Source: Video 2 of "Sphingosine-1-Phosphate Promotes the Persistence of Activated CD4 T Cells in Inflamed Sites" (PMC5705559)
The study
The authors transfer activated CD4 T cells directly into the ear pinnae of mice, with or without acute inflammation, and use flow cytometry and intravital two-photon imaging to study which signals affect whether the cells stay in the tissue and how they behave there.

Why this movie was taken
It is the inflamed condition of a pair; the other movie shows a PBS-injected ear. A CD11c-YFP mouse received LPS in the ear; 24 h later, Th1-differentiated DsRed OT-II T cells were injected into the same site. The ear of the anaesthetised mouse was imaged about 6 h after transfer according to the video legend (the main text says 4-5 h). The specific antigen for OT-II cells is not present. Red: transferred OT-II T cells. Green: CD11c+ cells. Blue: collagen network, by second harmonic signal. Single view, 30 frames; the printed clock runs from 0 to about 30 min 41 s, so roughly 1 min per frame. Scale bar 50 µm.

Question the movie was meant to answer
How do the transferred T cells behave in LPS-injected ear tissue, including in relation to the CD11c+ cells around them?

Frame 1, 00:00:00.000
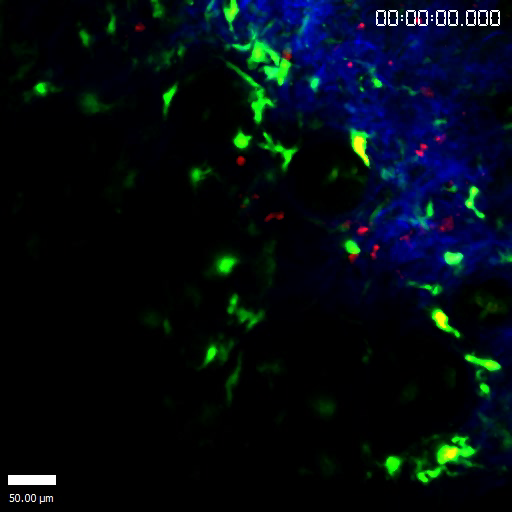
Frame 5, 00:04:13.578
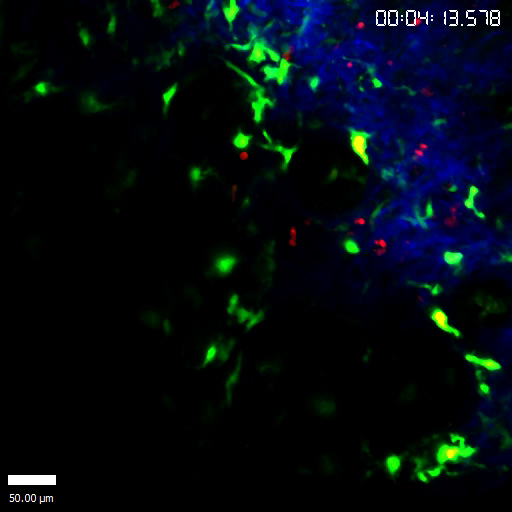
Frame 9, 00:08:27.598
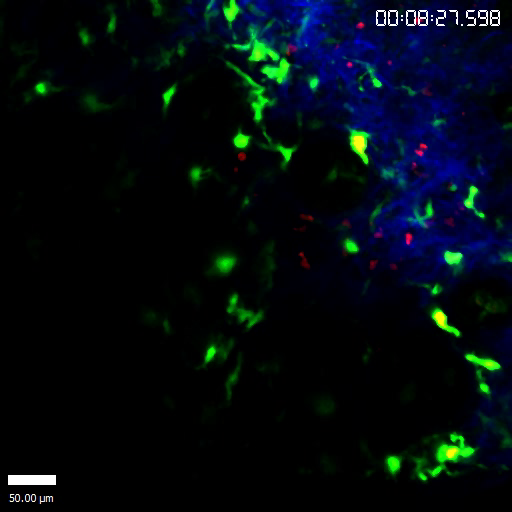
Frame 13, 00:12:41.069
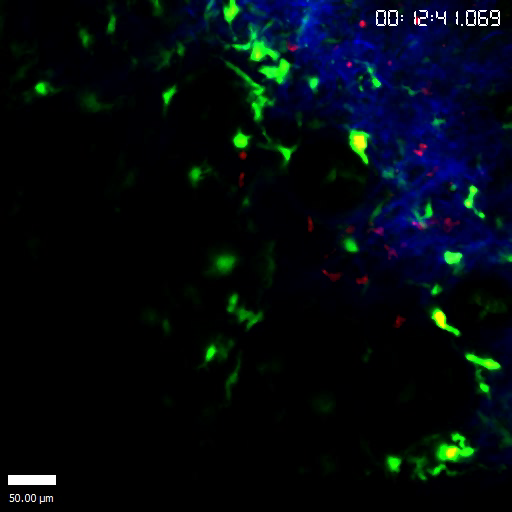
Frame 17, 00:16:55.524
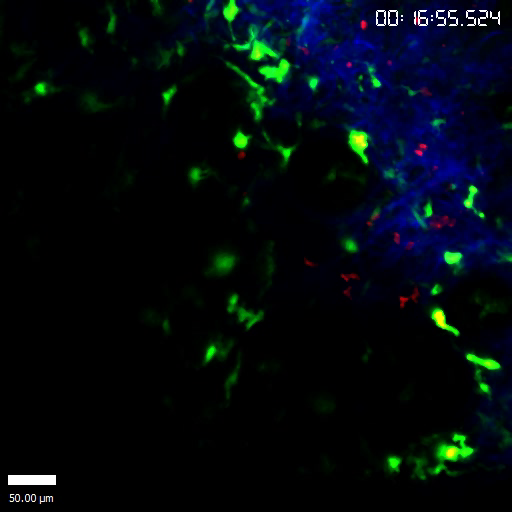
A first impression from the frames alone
One CD11c+ cell loses its DsRed-channel signal while its YFP stays bright. Frames: at the start the DsRed-channel signal fills most of this cell. From about frame 11 it shrinks to a central patch, and by frames 25-30 it is almost gone, while YFP still looks bright. The CD11c+ cluster at the far lower edge of the field keeps its double-signal core, so the loss is not uniform. Inference: (a) if YFP is saturated on display, bleed-through acts as an unsaturated readout, and the cell is spreading and diluting its YFP or moving in depth; (b) the cell held ingested DsRed or autofluorescent material that is being degraded, dispersed or bleached. Option (b) would mean a skin phagocyte clearing transferred-cell material, which no-antigen motility analysis would miss.

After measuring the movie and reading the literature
Fading "red" is probably overspill from overbright YFP
One CD11c+ cell in inflamed mouse ear does lose its red signal over half an hour, but the red is probably the cell's own very bright YFP spilling into the red channel (not proven, because no single-colour control exists), so the fading more likely reports the cell dimming, moving or changing shape than clearing T-cell material.

The tests that would settle this cannot be run: there is no single-colour control, no CD11c-YFP ear without DsRed cells and no unsaturated z-stack. What follows is an inference about one cell.

The fading is real. In LPS-inflamed ear, a CD11c+ cell that starts yellow loses about 85% of its red. It is not alone: 9 of 24 CD11c+ objects have a red core, and in 2 of 9 the core red falls by more than half. The claim that YFP stays bright is unsupported, because most of the cell is at the display ceiling in green. In its process, where green leaves the ceiling, both colours fall, red halving by frame 8 and green by frame 24.

I think the red is mainly YFP spilling into the DsRed channel. The best evidence is coupling: among 228 pixels whose green was still at ceiling midway, those that had lost more red later lost more green (Spearman 0.61). Independent cargo need not do that, though shape change could contribute. Red also sits inside near-ceiling green, whereas T-cell red does not. In the PBS movie, one of two yellow-core cells loses red while green remains high, then loses green. Inflammation is therefore not required.

Several results weigh against this. Two saturated PBS cells have steep edges yet almost no red, while two yellow-core cells with shallower edges have strong red. Brightness proxies therefore fail between cells in that movie. The proxy is also weak in the second LPS cell, and red-before-green is partly built in by saturation. I lowered the probability from 0.85 to 0.75. The order test is not empty: two orange PBS objects lose green first in every lost pixel.

The cause of the dimming is untested. Red first gathers in the body as the process empties, suggesting shape change; later all of it falls. Field-wide green falls about 31% and collagen about 19%, so depth drift or bleaching may add to it. Dermal DC shape and motility changes after LPS are known.

Uptake of T-cell material remains possible, at about 0.08. There are no puncta, no engulfment and no departing T cell, and a stationary T-cell pair keeps 85% of its red, against general bleaching.

Figures 1, 2, 3 and 7 and all three supplements do not show the double signal. Bleed-through causing false colocalisation is known. What is left is a caution: yellow CD11c+ cells in these two movies should not be read as T-cell uptake without unsaturated data.

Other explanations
1. Ingested DsRed material dispersed or degraded (about 0.08). For: such uptake is possible in skin; counterexamples above; red moves from process to body. Against: red fills the cell's own outline, no puncta; coupling to later green loss. No uptake event visible. Not excluded.
2. Autofluorescent contents (about 0.07). For: Video 1 is rich in orange objects: 1,801 of its 3,162 red pixels at f1 have mid green of 60-200; 2 of 4 Video 1 red-core objects lose green first (94/94 and 31/31 pixels), so the order test does separate this kind. Against: in Video 2 only 37 of 1,875 red pixels have mid green, and this cell goes red-first.
3. DsRed T cell over or under it that leaves (about 0.04). Against: red follows the process; about 250 px against 25-93 px for neighbouring T-cell objects; no departing red body seen.
4. Selective DsRed bleaching (about 0.03). Against: the stationary T-cell pair keeps 85% of its red.
Remaining about 0.03: mixtures or unknown. Depth shift and YFP bleaching are causes inside the main explanation; they were not separated.

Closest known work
PMC6886781 (opened, passages), nearest: bleed-through in multiphoton images gives false positives and confuses colocalisation. Same: artefact class. Differs: an unmixing method, not YFP to DsRed in skin. Left as new: only that these particular movies probably show it.
PMC2583051 (opened, passages): CD11c-YFP ear skin by two-photon; dermal DC motility and shape change after LPS; DsRed2 parasites taken into vacuoles; a YFP-low dermal population is autofluorescent. Differs: parasites or beads, not T-cell material, and no fading double signal in the passages read.
PMC3499560 (not opened; search abstract only): DCs that phagocytose apoptotic T cells become inhibitory.

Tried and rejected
Duplicate frames and lateral drift: not found. General DsRed bleaching: argued against by stationary T cells. Mid-green halo as brightness proxy: not monotonic (306, 202, 291), dropped. Edge gradient as a universal brightness proxy: fails in Video 1 (2 steep saturated cells without red) and is weak in the second Video 2 cell. Red-first order as stand-alone proof: rejected because display saturation partly builds it in. Nesting as stand-alone proof: a saturated cell with diffuse red cargo could look nested. Video 1 top cell: saturated pixels 172 to 77 while red pixels in the window rise 18 to 48 (f1 to f19), but nearly all of that red lies in green <200 and its body has no red core, so it is not core red in the cell. Box B240 was misplaced and discarded.

